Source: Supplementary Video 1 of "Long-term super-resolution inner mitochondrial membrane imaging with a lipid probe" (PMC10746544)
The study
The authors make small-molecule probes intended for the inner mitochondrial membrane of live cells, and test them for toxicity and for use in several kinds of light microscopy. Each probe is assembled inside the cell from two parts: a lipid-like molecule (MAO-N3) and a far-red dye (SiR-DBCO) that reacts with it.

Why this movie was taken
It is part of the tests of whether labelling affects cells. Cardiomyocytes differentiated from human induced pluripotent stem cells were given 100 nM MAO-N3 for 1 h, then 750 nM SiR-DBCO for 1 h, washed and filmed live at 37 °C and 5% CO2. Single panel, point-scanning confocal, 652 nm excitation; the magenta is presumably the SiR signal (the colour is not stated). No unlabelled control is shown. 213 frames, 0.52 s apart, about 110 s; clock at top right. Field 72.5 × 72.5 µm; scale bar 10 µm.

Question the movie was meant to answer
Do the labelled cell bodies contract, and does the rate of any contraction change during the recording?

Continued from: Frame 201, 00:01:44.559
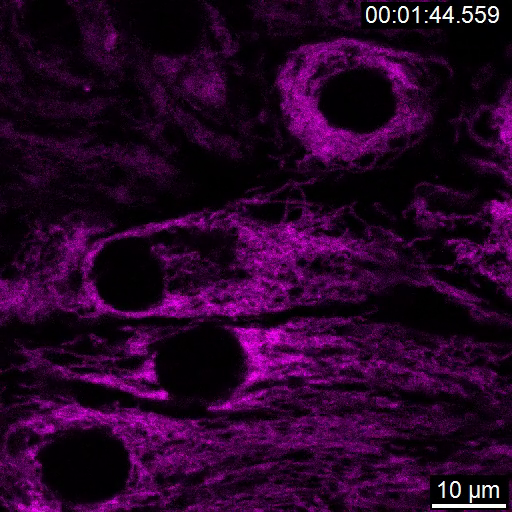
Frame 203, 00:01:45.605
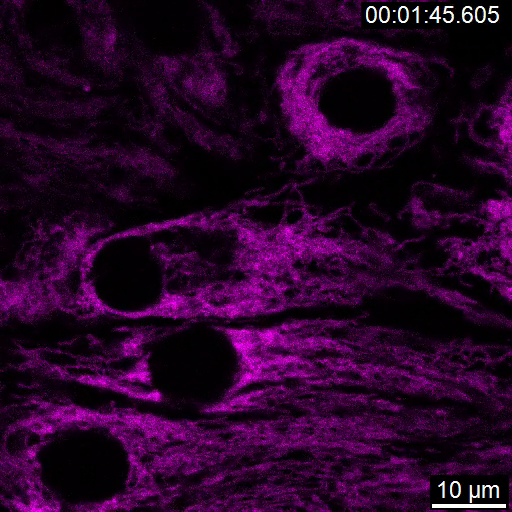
The lower-middle cardiomyocyte relaxes from the 104.6 s twitch. By 105.1 s its nucleus and the mitochondria packed at its end have made nearly all of the roughly 1 µm return, and they are at rest by 105.6 s. The recoil looks as prompt as after the first twitches a hundred seconds earlier, so calcium reuptake and crossbridge release probably still have enough ATP, though neither is measured and a modest slowing could go unseen.

The nuclear edge facing the long, mitochondria-filled part returns slightly further than the opposite edge, about 1.0 against 0.9 µm, as expected if a slightly stretched nucleus shortens when tension falls. The nucleus above returns about 0.2 µm, mitochondria beyond that cell's tapered end about 1 µm, and the ring-shaped and lower-left nuclei hardly move.

Slits between the mitochondrial rows clear slightly once more, without obvious fragmentation.

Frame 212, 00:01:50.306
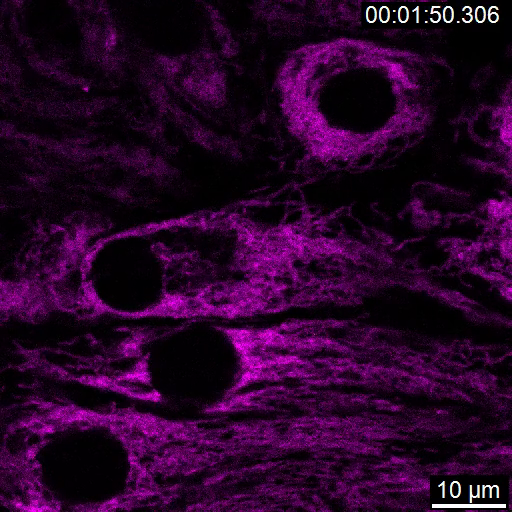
The lower-middle cardiomyocyte fits one more complete twitch into this interval, starting from rest at 106.6 s. At 107.2 s its nucleus and the mitochondria at its end are about 0.8 µm along the usual path, and by 107.7 s they are back to within 0.1 µm. Shortening and recoil together therefore take well under a second, suggesting that calcium release and reuptake still cycle promptly. The neighbouring nuclei move little. The cells then stay relaxed through 110.3 s.

This twitch follows the 104.6 s one by about 2.7 s, within the usual range of roughly 2-5 s. Apart from the one pause of nearly 13 s, gaps average 3.3 s before it and 3.0 s after it, so the rate ends no slower than it began, although each gap varies.

The labelled cells thus contract from start to finish without visible weakening, sustained contracture or obvious mitochondrial fragmentation. The pause is the one departure from steady beating, and without unlabelled cells neither a probe effect nor ordinary irregularity can be excluded as its cause.

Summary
In cardiomyocytes, calcium release normally lets myosin shorten the sarcomeres, and calcium reuptake relaxes them; both the crossbridges and the pumps use ATP made largely at the mitochondrial inner membrane. Calcium, sarcomeres and ATP are not shown here, so SiR-labelled mitochondria and the dark nuclei they surround report shortening by being carried along. The cells twitched 32 times in 110 s. At well-caught beats the lower-middle nucleus and adjoining mitochondria moved 0.7-1 µm along the cell axis while mitochondria some 30 µm further along hardly moved, a shortening of about 2-3%. Each twitch lasted about 0.3 s at half height. The scan passes the ring-shaped cell first and the lower cells last, so a beat can look large in one and small in the other. From 44 to 56 s the whole field stopped twitching, at relaxed length, then resumed with full-sized beats. The main mitochondrial rows deformed reversibly, without obvious fragmentation.

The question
Labelled cells do contract: comparing 0 s with 33.5 and 64.3 s shows the displaced lower-middle nucleus, and 84.2 and 110.3 s show it back at rest. Independent contraction of the upper, ring-shaped and lower-left cells is not established; the upper one is stretched during each beat. The rate did change, but only for a while. The 14 beats up to 43.8 s came 2.1-4.8 s apart (mean 3.3 s); then nothing for 12.7 s, the longest silence by far; then 18 beats from 56.5 to 107.4 s came 1.9-5.1 s apart (mean 3.0 s), the first gap being the longest. There is no lasting slowing and no loss of displacement. Without an unlabelled control, the movie cannot show whether the pause, or the irregularity, comes from the probe, the light or the cells themselves.

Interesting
First, the pause. Every moving region fell silent together and came back together, so a failed trigger, in a pacemaking cell perhaps outside the field or in conduction from it, is more likely than failing myofibrils. The pause is certain; its cause is a guess. Gaps outside it vary by about a quarter of their mean, far more than the 3% reported for untreated human iPSC-derived clusters beating at about 1.3 Hz [PMC6773847], though those were faster and larger. Voltage or calcium imaging over a wider field, with unlabelled and unilluminated controls, would test this.

Second, the upper cell is pulled rather than shortened: its nucleus moves about 0.2 µm, while mitochondria beyond its tapered end move slightly over 1 µm in the same direction, a stretch of about 2%. The pattern is certain; the stronger contraction further along is inferred. Traction-force microscopy with gap-junction block would separate coupling from pulling.

Third, nuclei lengthen during twitches. The ring-shaped cell's nucleus lengthens by about 0.3 µm when the scan catches it, consistently; the lower-middle one by only 0.1-0.2 µm, near the limit of measurement. In adult cardiomyocytes the nucleus shortens along the contracting axis [PMC12611788], so these nuclei probably sit in parts being drawn out by neighbours. A nuclear label and fast volumetric imaging would rule out a change of optical section.

